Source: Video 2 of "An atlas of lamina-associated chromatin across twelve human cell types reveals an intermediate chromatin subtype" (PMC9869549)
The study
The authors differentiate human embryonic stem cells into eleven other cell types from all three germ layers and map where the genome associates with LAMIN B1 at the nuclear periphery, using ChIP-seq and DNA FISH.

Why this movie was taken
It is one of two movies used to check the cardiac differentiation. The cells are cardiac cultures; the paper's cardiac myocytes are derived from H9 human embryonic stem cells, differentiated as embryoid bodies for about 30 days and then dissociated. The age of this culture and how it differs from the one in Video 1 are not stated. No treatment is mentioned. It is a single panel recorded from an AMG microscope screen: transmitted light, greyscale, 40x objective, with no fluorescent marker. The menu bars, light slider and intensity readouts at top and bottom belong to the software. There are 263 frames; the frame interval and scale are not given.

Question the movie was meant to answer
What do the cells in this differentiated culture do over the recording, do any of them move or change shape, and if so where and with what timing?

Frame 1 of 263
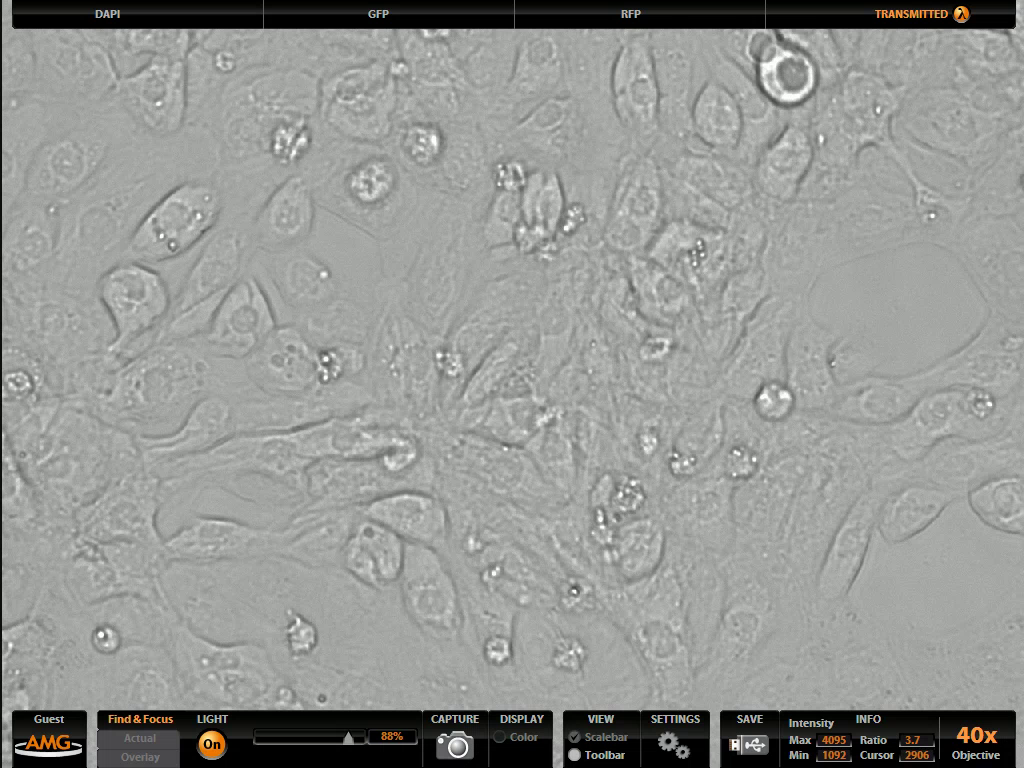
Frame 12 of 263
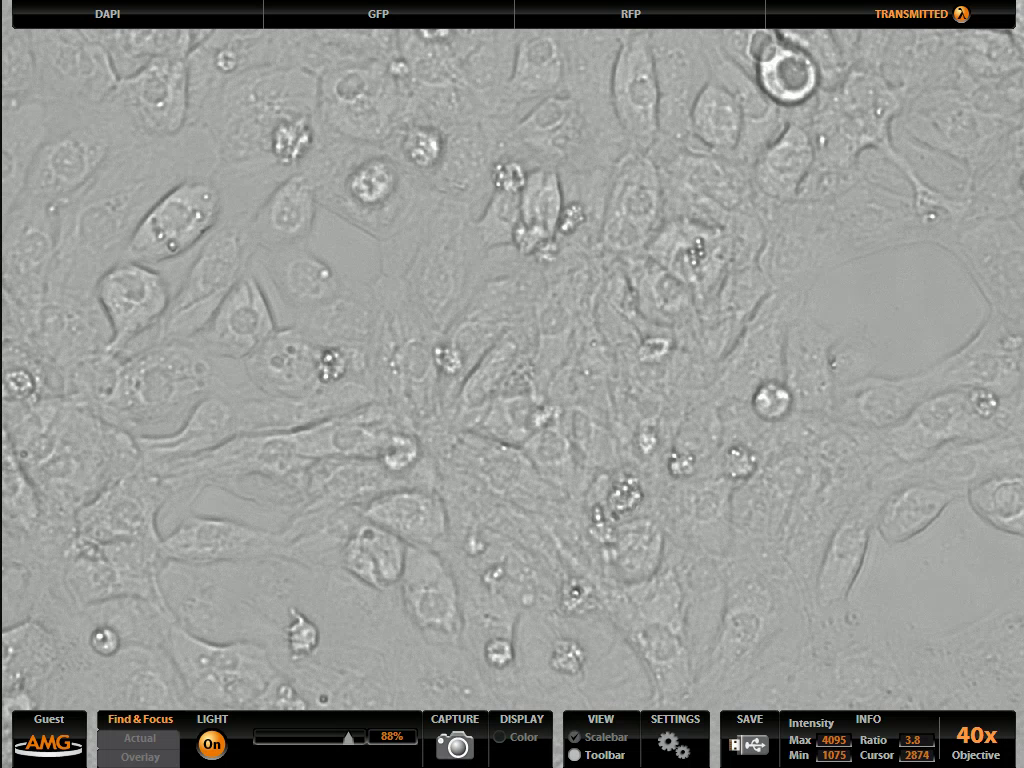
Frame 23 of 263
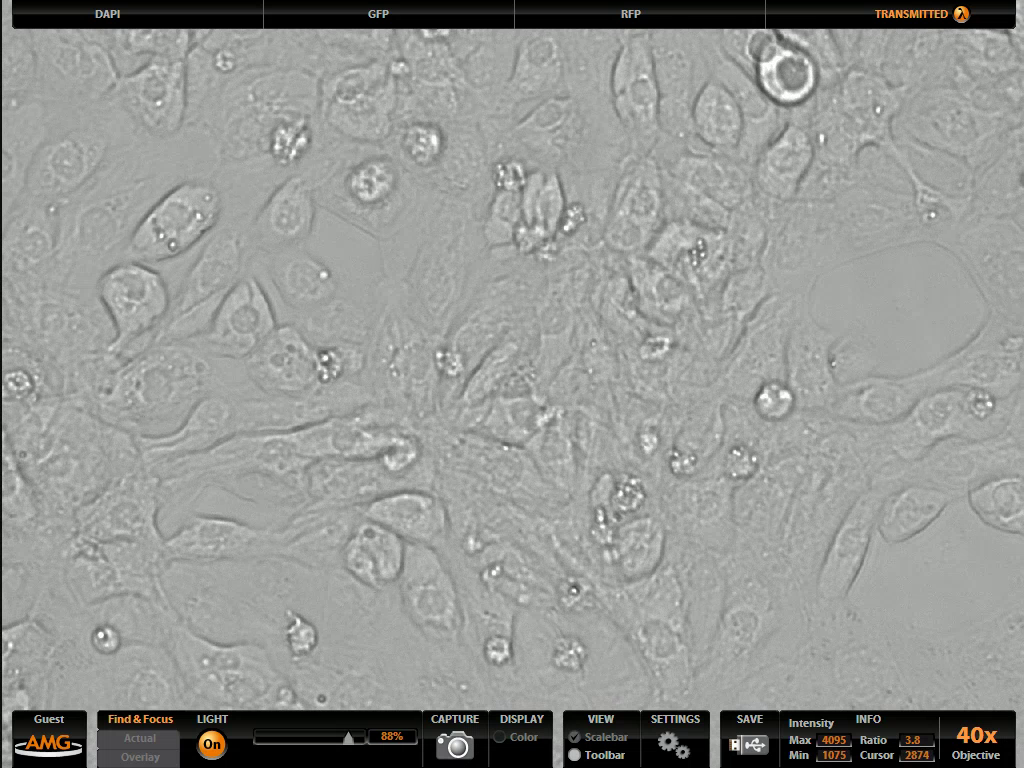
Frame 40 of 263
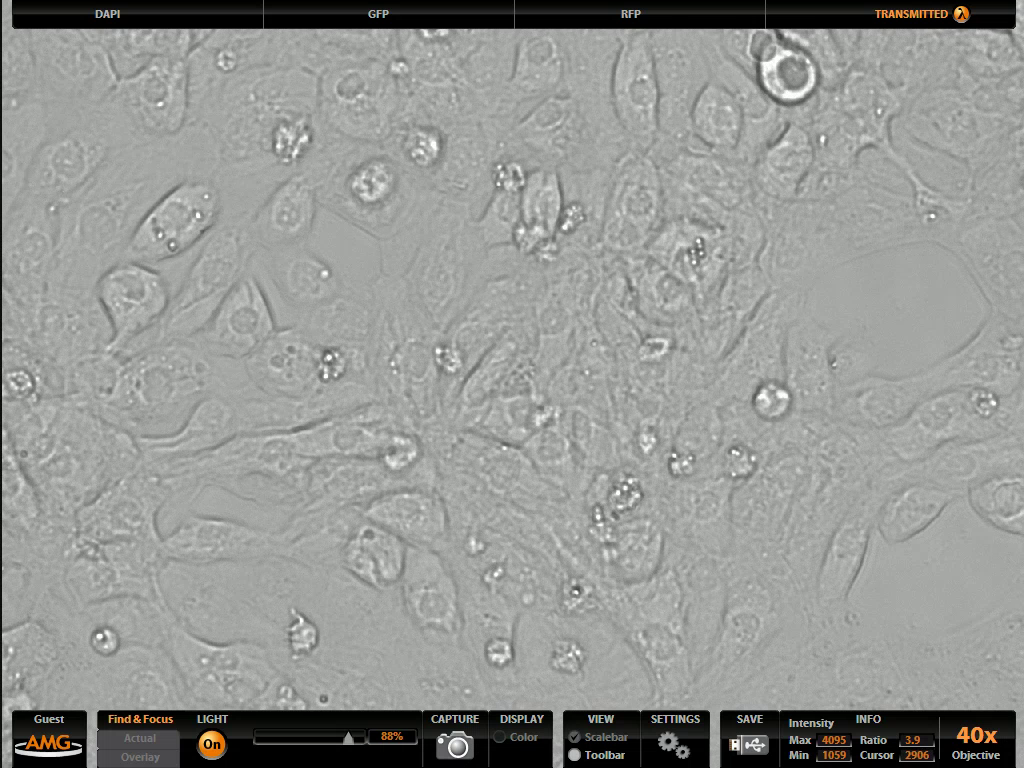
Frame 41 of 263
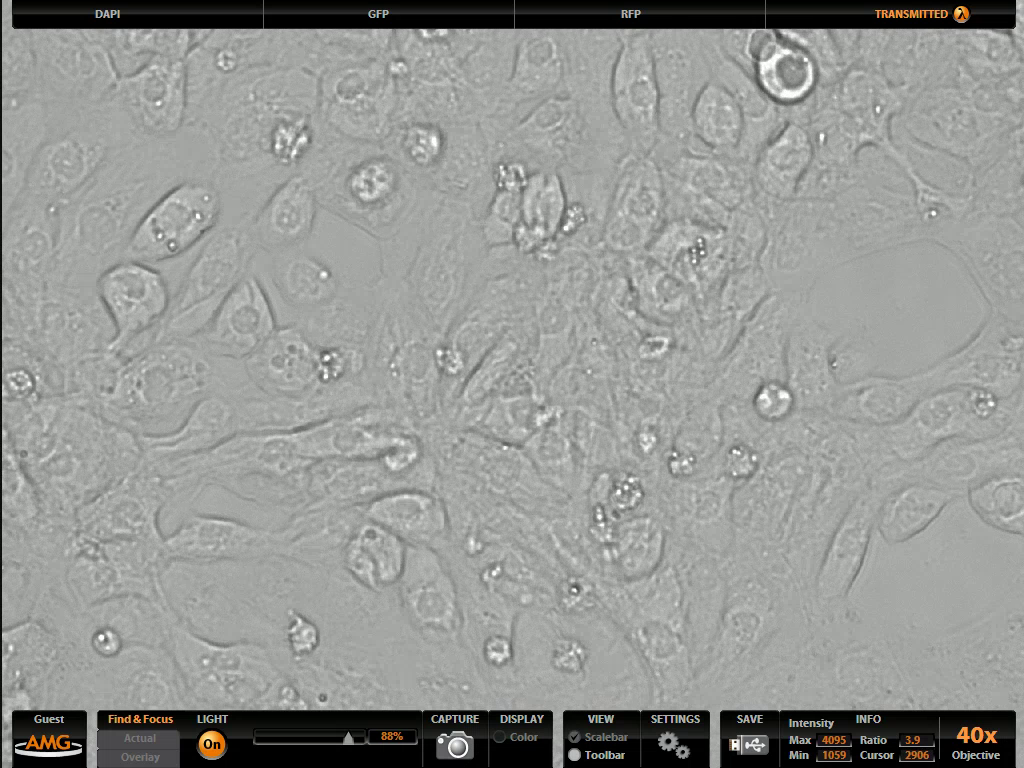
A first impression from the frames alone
The refractile body swings past its resting place in each beat, suggesting two muscle groups that pull in turn. Seen: in the kymograph the body shifts away from the gap at onset, then crosses its resting position and sits on the opposite side before settling. This recurs in nearly every beat, though it is brief or faint in some (near frames 140 and 228). Both edges of the body move the same way, so this is displacement and not a change in its width. The notes show the gap cells still pulled in, and the flank opposite the gap already released, during the second phase. Established: inertia is negligible at cell scale, so an attached body should not coast past rest. Inference: the overshoot needs a force that outlasts the first one. The simplest source is a second contractile group, near the gap, that relaxes later than the group that pulled first and is briefly unopposed. The notes recorded the swing and the release order separately; the absence of inertia links them. Fluid drag on a loosely held body is the main alternative.

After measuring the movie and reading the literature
Beating heart cells are tugged twice per beat
In one dish of beating human heart cells, a bright round body is pulled one way and then carried past its resting height in every recorded beat, just as a nearby patch of the sheet reaches its tightest point.

What the evidence cannot decide comes first. No calcium, force or uncoupling record exists, so active contraction is inferred from shape change, in one field, around one body, at coarse time sampling.

The movement itself is secure. In 11 of 11 complete beats the bright body first moves about 2.5 px up and left, then drops 0.6 to 2.0 px below its resting height before settling; tracking noise at rest is 0.03 px. All five parts of the body tested move together, and the whole field shifts only about 0.1 px. The horizontal position crosses rest in 0 of 11 beats, so this is a loop and not a straight swing.

The tissue shares in it, to a smaller degree. Attached cells below and to the right pass rest by 0.2 to 0.6 px in 8 to 11 of 11 beats, and the body does not lag behind them. By a stricter test few of the close neighbours reverse (2 of 26), and their average does not predict the body's rebound. A tall body tilting, or unseen cells, may therefore enlarge it. Still, motion of tissue over 200 px away predicts most of the rebound in held-out beats once a second time component is included.

Where does the second pull come from? Displacement alone pointed to the centre of the field, and I first accepted that. Area change says otherwise. Tissue below the body is most shrunken at the first phase (within 2% in 9 of 11 beats). A band at the lower-left corner of the gap is not shrunken then (0 of 11), but is at its tightest in exactly the rebound frame in 10 of 11 beats. The centre hardly shrinks. This supports the first reader's idea of a second group near the gap. Against it, the body heads 24 degrees away from the band, the lower gap margin peaks too early in 9 of 11 beats, and I chose the band after seeing the map. Two details need correcting: the band shortens later, not merely relaxes later; and the flank already released is the one near the gap, not the opposite one.

Video 1 shows a weak version in 10 of 234 moving patches.

The source paper reports only beating; Figs 1, 4, S1 and S9 show no motion. Sequential shortening followed by stretch is well described in the asynchronous heart and regional order in human cardiomyocyte sheets. What remains is a small, clear example of a known principle.

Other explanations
1. Field centre as the second source: about 15%. For: displacement there peaks at phase 2 (median 100%) and direction is 3 degrees off on average. Against: its area shrinks by only 0.35%, over 0.3% in 7 of 11 beats, with scattered peak times; it is probably carried. 2. Far left: large displacement at phase 2 but the area is stretched in 10 of 11 beats, so probably passive. 3. Fluid drag or loose attachment as the cause: under 10%. For: body overshoots by 1.5 px, attached cells by 0.2 to 0.6, and few of them strictly reverse direction. Against: those cells cross rest too, none of five neighbours leads the body (best at 0 frames), and the body returns to rest each beat. 4. Tilt or height magnifying a small basal motion: about 50% as a contributor. For: affine ring prediction is +0.02 against +1.48 px. Not testable in one focal plane. 5. Unseen cells above the edge or under the body: about 25%, not testable here. 6. Stage, focus or codec artefact: under 3%. 7. Inertia: excluded on established low Reynolds number physics.

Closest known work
Nearest: PMC4512705 (opened at passages): in the asynchronous heart early-activated regions shorten and are then stretched as late regions contract (rebound stretch). Same principle of sequential shortening in coupled muscle; differs in scale (whole ventricle, pacing or bundle branch block) and in measuring strain, not a body crossing rest. PMC10716988 (opened at passages): same rebound stretch in single ventricles. PMC7511828 (opened): closest preparation, hiPSC cardiomyocyte sheets; contraction and relaxation order differ by region and the centre may be passively stretched; no rest-crossing in the passages read. PMC13492994 (opened at passages): strain-timing asynchrony in hiPSC microbundles. PMC3984432 (opened at passages): uneven beating within single hiPSC cardiomyocytes. Left as new: only the cell-scale instance, a surface body carried round a loop past rest in 11 of 11 beats in one patchy hESC culture.

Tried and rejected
My own first reading, that the field centre is the second contractile source: displacement and direction favoured it, area strain did not. Centre delay: onset later than the flank above the gap in 7 of 11 beats and equal in 4; release later in 8, equal in 2, earlier in 1; but the lower gap margin releases at the same times, so release timing does not single out the centre. Stage shift. Width change. One common contraction centre: only 50% and 46% of vectors point to it. Local affine carriage of the body: fails for the rebound. Body lagging neighbours: none. Overshoot as a trait of round bodies: 5 of 18 tested, target included (8 of 11 beats by that stricter test), reverse in 8 or more beats. First Video 1 baseline swamped by drift, redone. First tracking script gave no output.

